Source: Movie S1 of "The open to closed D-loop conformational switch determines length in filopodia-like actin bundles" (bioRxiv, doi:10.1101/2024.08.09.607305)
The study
The authors grow filopodia-like structures (FLS), bundles of parallel actin filaments, without cells, by adding Xenopus laevis egg extract to a PI(4,5)P2-containing supported lipid bilayer. They test how antibodies from a phenotypic screen on FLS affect them.

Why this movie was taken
To follow older and newly added actin separately. Extract was preincubated with R347 (isotype control antibody, left) or mAb14 (screen antibody, right). Fluorescent actin across the field was bleached just before filming, so actin already in place is faint and freshly added actin is bright. Colour shows actin intensity (dark purple low, yellow-white high). Side views (x-z maximum projections of spinning disk confocal stacks), bilayer at the bottom. Top row: 5-15 min after assay start; bottom row: 25-35 min, a different region (printed clocks; the legend gives 5 min for both, apparently a slip). One frame every 20 s for 10 min. Scale bar 10 µm.

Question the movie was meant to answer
How do the older, bleached actin and the newly added actin behave over time with each antibody, at each stage?

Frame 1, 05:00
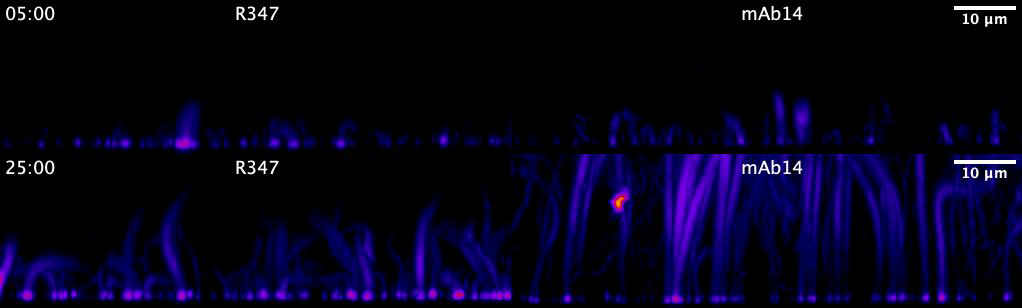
Each filopodia-like structure is a bundle of parallel actin filaments built by Xenopus egg extract on a PI(4,5)P2 membrane. In earlier work on this system, the lipid recruits adaptors and N-WASP, which activates Arp2/3. Elongation factors such as Ena/VASP and formins join the tip complex, and fascin crosslinks the filaments. Barbed ends face the bilayer, so monomers should add at the base and push older actin up into the extract, where it can be disassembled. Bleaching makes this testable: new actin should appear as a bright segment at the membrane, while the faint shaft shows whether old actin moves, persists or is lost.

At 5 min, the bundles are young with either antibody, mostly only a few µm tall. By 25 min the populations differ: control bundles are curved and mostly end within about 10-17 µm, whereas many mAb14 bundles are long, fairly straight and run out of the imaged volume, so their true length is unknown. This could reflect faster assembly, slower disassembly or both, which one frame cannot separate. The bright foci at the membrane are probably assembly sites already taking up fresh actin, though incomplete bleaching could contribute. The intense clump among the older mAb14 bundles, away from the membrane, is probably unbleached actin that drifted in.

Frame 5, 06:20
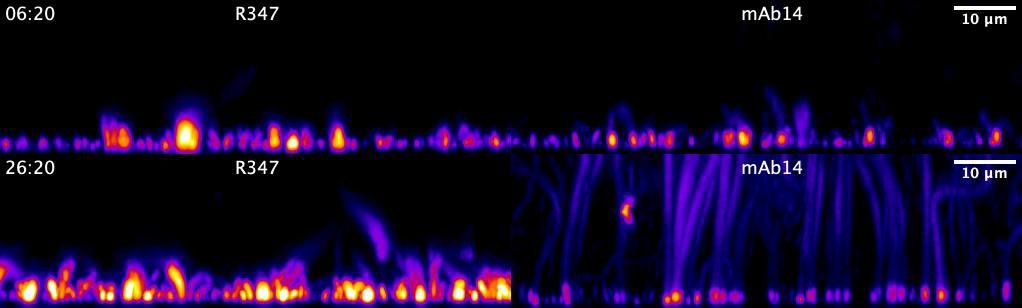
Control bundles are adding actin at the membrane and losing their older part at the same time. Within 20 s the basal foci brighten sharply, supporting their identification as assembly sites. By 26:20 many older R347 bundles carry fresh segments several µm tall, as expected if barbed-end growth at the bilayer pushes older filament upward. Most of their faint shafts have meanwhile disappeared, and a detached bundle with a free lower end appears above the membrane at 26:00. This suggests that severing or breakage joins depolymerization in removing old actin, perhaps through cofilin, although the piece could have drifted in.

With mAb14, the young bundles also take up actin, but more modestly, and several faint shafts persist. The older ones brighten only in a thin basal layer, while their long shafts barely change. Their length therefore fits slow disassembly better than fast current assembly, although earlier growth was not seen. Actin retained in stable bundles may be depleting the monomer pool, slowing growth.

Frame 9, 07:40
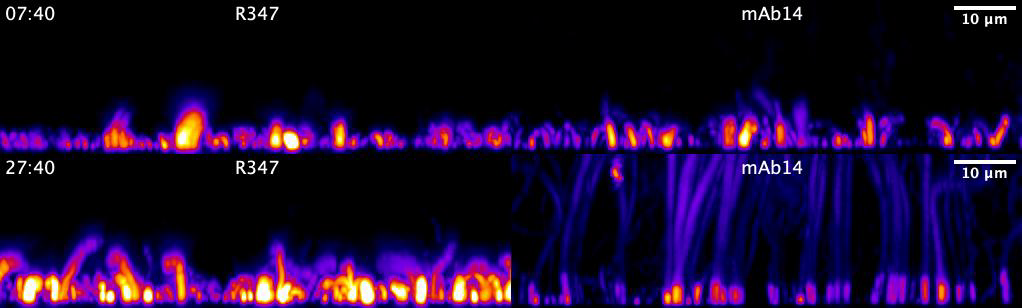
The older mAb14 bundles are still growing from the membrane while keeping the actin they already had. Their fresh basal segments lengthen from about 2 to 4 µm in 80 s and run directly into faint shafts that show little loss. This fits insertion at the bilayer beneath a long-lived bundle, and makes slow disassembly the more likely source of their length. The clump rises about 6 µm, faster than the fresh segments lengthen, so it is probably drifting rather than riding on a bundle.

Young mAb14 bundles have caught up in height: their fresh segments are now at least as tall as most young control ones, although their bases are still only about half as bright on average. A general block to elongation is therefore unlikely. They may have fewer or thinner assembly sites, or may have started from dimmer ones.

Older R347 bundles carry bright, bending segments, some approaching 10 µm, but little faint shaft remains above them. The detached bundle tips over by 27:00, settles among the growing bundles and becomes hard to follow. This confirms it was unanchored, but its apparent shortening could be disassembly or rotation.

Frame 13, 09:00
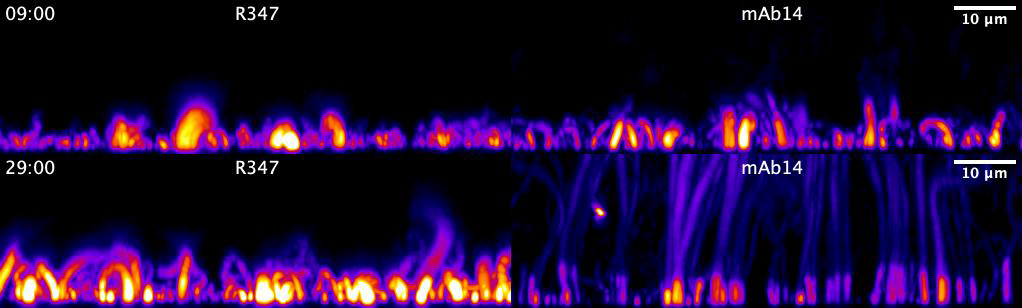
With R347, older bundles keep adding actin at the membrane, but the upper parts bend, fade and fray. One thick bundle that arched sideways at 28:20 swings upright by 29:00, its fading end reaching roughly 18 µm. Unbending as well as growth must account for this rapid rise, so height is a poor measure of assembly here. Its dimming away from the base probably reflects filament loss and fewer overlapping filaments, though motion blur could contribute. Its faint end may be surviving older actin, so loss is not necessarily complete in every bundle.

Older mAb14 bundles lengthen their fresh segments more slowly, from about 4 to 5 µm, beneath shafts that still persist. This further supports retention over fast assembly. The bright clump reverses and falls about 6 µm while these shafts stay put, confirming that it is drifting.

Young bundles grow with both antibodies: some control segments curl over, while several mAb14 segments lengthen and keep faint actin above them.

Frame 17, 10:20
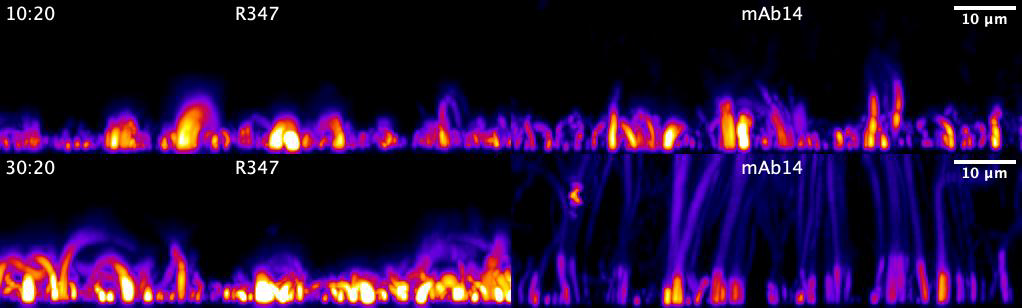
Control bundles keep growing at the membrane but cannot hold the height they gain. The older R347 bundle that stood about 18 µm tall at 29:00 becomes diffuse and throws off a thin, hooked strand by 29:40. By 30:20 it is lost in a low, arched tangle, mostly below about 11 µm, while nearby bases stay bright. Its upper part probably both buckled and lost filaments. Loss of crosslinking or severing would weaken it, but folding out of view could contribute. Another older bundle bows into a wide loop, suggesting that growth continues in flexible bundles.

A young R347 bundle rises from about 5 to 8 µm in a minute and folds over as it rises, so bending begins early here too.

Young mAb14 bundles also lengthen, some to about 11 µm. One bright segment now seems to end a few µm above the membrane, perhaps through weaker insertion beneath it or detachment. Older mAb14 bundles add about another 1 µm of fresh actin, much as in the previous 80 s, so their segments now span roughly 5-8 µm. Their shafts persist above this steady insertion, so retention, rather than a halt in assembly, sets these bundles apart.

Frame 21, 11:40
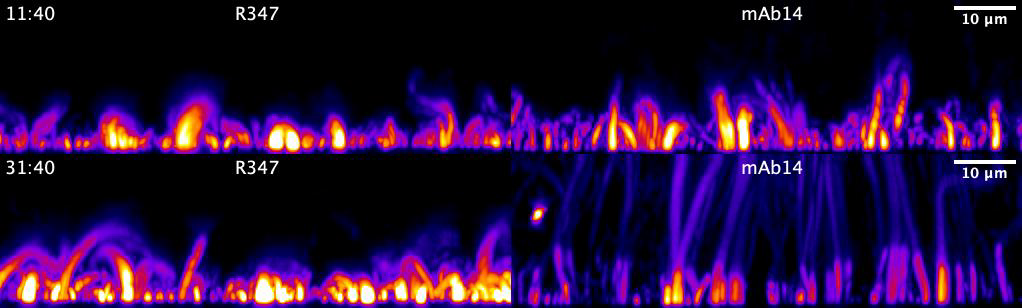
Fresh actin insertion continues at the membrane in both conditions, but the R347 bundles remain too flexible to keep a stable shape. The young control bundle that had folded over swings its faint upper part to the opposite side by 11:00. Its bright lower segment then lengthens and bends, still joined to a hooked, dimmer tail. The dim part therefore rides on new growth, so some young control bundles retain distal actin for a while, though the tail could be early post-bleach actin that has since thinned.

Among older R347 bundles, one near the edge rises from about 10 to 14 µm while another tilts over. The low tangle throws up faint strands around 31:00 that then disperse, consistent with filament loss plus movement out of view.

Young mAb14 bundles reach about 13 µm, and the raised segment still has a dim base without drifting off, making detachment less likely. Most older mAb14 segments lengthen by about another 1 µm, to roughly 6-9 µm, while their shafts persist. Assembly beneath these bundles is therefore modest but continuous, and retention still explains their length best.

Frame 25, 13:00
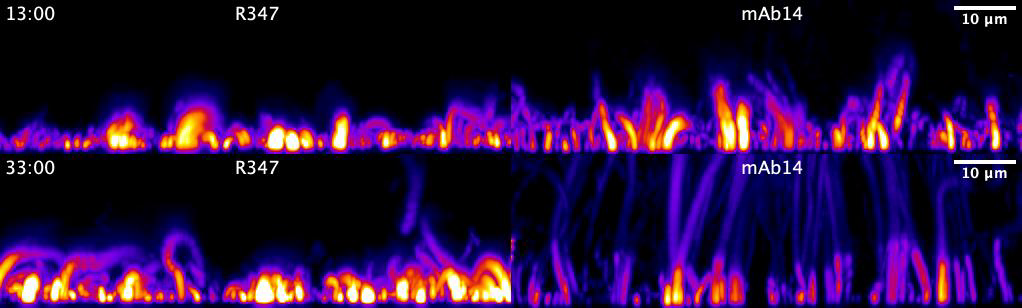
Older R347 bundles remain assembled at their bases, but their upper parts fold and perhaps break. One bundle stands about 16 µm tall at 32:40; by 33:00 a bent, dim stalk leans there, and a separate strand at least 12 µm long hangs above and beside it. Its lower end is free, roughly 11 µm above the membrane. Severing could have made it, perhaps by cofilin or at a strongly bent site. However, a very faint upright streak already hangs a few µm from the strand's position at 32:40, while the bundle still stands, so drift-in from another depth is at least as likely. Another bundle tilts, rises and curls into a hook, while the neighbouring loops flatten. The young hooked control bundle swings upright by 12:00, then folds over; its dim tail becomes hard to trace.

Young mAb14 bundles keep their form, the tallest reaching about 15-16 µm. The raised segment barely lifts, so neither release nor rapid insertion beneath it is supported. Older mAb14 bundles go on inserting actin at a little over half a µm per minute: most fresh segments now measure about 6-10 µm, and some lean as they lengthen. Their faint shafts still persist, so basal growth and distal loss are clearly not balanced here. The drifting clump moves to the edge of the field.

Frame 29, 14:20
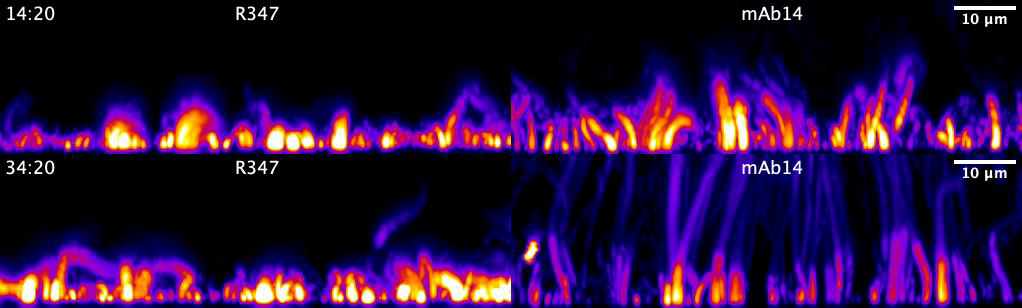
Membrane-anchored growth and the fate of released actin can be compared here. Among the older R347 bundles, the free strand tilts and tumbles in the extract, and by 34:20 both ends are visible about 12 µm apart. It has therefore survived at least 80 s without obvious fragmentation, so disassembly of an unanchored bundle need not be immediate. Its lower end is brighter than its upper end, as if it held more filaments or more post-bleach actin, but neither end gains a new bright segment like those at the membrane. That is consistent with assembly needing the lipid-bound complex, although its barbed ends may simply be capped. The hooked and leaning bundles collapse into low arches, while their bases stay bright.

A young R347 bundle climbs from about 7 to 10 µm as its bright stem lengthens and leans. Its dim distal arm stays folded down, again showing new actin carrying thinner, older material that bends easily.

Young mAb14 bundles stay near 15 µm at most, but one leans over sharply, so retention does not make every bundle rigid. Older mAb14 shafts barely change, while most basal segments still lengthen by roughly 0.5-1 µm in 80 s. Insertion is slowing but has not stopped.

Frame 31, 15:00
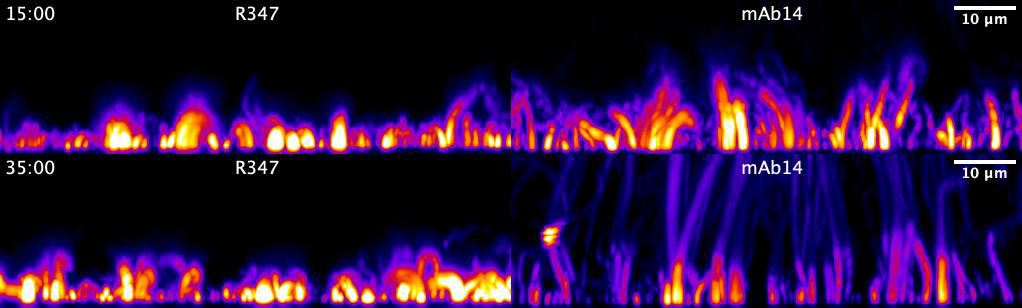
Control bundles hold their assembling bases, but their flexible distal actin keeps shifting. In the older R347 population, a low arch spanning most of 10 µm shrinks within 40 s to a short hook on its anchored stem. Severing could explain this, but the remnant ends in an abrupt vertical edge, so the bundle more likely swung out of the projected depth. The same may apply to some losses I earlier attributed to breakage. The free strand drops, bends and nearly vanishes by 35:00. It survived about two minutes, but disassembly and departure cannot be separated. A neighbouring stem curls into a tight loop, showing how little the control bundles resist bending.

Young bundles barely change with either antibody. Older mAb14 bundles now mostly carry 7-10 µm of fresh actin, nearer 12 µm in the dimmest, beneath faint shafts that still persist. Several of these segments lean apart, as though new length were being added beneath shafts that cannot rise freely. Ten minutes after bleaching, continued but slowing basal insertion with strong retention of old actin, probably through reduced disassembly, best explains their length. Which protein mAb14 acts on cannot be read from these frames.

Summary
Filopodia-like structures insert actin at membrane assembly sites, and their length depends on insertion and removal. Basal foci brightened within 20 s of bleaching in all fields. In older R347 bundles, faint actin more than about 11 µm above the membrane fell by over half in 40 s and was nearly gone by 27:00, partly because bundles folded down. Bright segments took over; these bent, looped and sometimes collapsed from 28:20 to 35:00, while their bases stayed bright. A thick young control bundle filled with fresh actin yet stayed about 7-8 µm tall, as if gain and loss balanced.

Young mAb14 bundles lengthened to about 13-16 µm by 15:00, many keeping dimmer actin above. Older mAb14 bundles kept nearly 90% of the shaft signal over ten minutes, above fresh segments that grew throughout: about 3-5 µm at 27:40, 5-8 µm at 30:20, 6-10 µm at 33:00 and mostly 7-10 µm at 35:00. Insertion slowed but did not stop.

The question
With R347, old actin is mostly lost within minutes and replaced from the membrane, clearest at 25:00 versus 27:40; some young bundles kept distal actin briefly. With mAb14, new actin enters at the base while old actin stays: 27:40 to 35:00 shows bright segments lengthening beneath persistent shafts. Young fresh segments are similarly tall with either antibody at 07:40, but mAb14 bundles outgrow most controls from 10:20 to 15:00.

This clearly shows basal addition in both conditions and stronger retention with mAb14 at the late stage. It answers the early stage only partly, because old actin was sparse. The late shafts leave the imaged volume, so their upward movement is not seen directly: one bent shaft rises only about 2 µm while its fresh segment reaches 7 µm, perhaps because material slides around the bend or the bundle leans. Reduced disassembly is the best explanation, but the movie does not show the mechanism or mAb14's target.

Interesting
1. Older mAb14 segments lengthen at about 1 µm/min at first and near 0.6 µm/min in the last five minutes. They are also slower than late controls, reaching 2-3 µm in 80 s against about 4-7 µm. Retained actin may deplete monomers, or tip complexes may weaken. The slowing is clear; its cause is a guess. Adding labelled monomer late, or measuring free actin and tip-complex proteins, would separate these.

2. Control bundles bend and loop, whereas older mAb14 shafts stay fairly straight. Long-lived filaments may form thicker or better crosslinked bundles. However, with mAb6 in the paper's Movie S2, persistent old bundles form wide arches, so retention does not require straightness. Fascin imaging, filament counts by electron microscopy and bending measurements would test this.

3. A free control strand at 33:00 survived about two minutes without adding a new bright segment, although its lower end was already the brighter one. Unanchored bundles may stop assembling without membrane factors, or their barbed ends may be capped. Confidence is low: it is one strand, and it may have drifted in. Cutting bundles by laser and tracking them in 3D with labelled cofilin and capping protein would help.

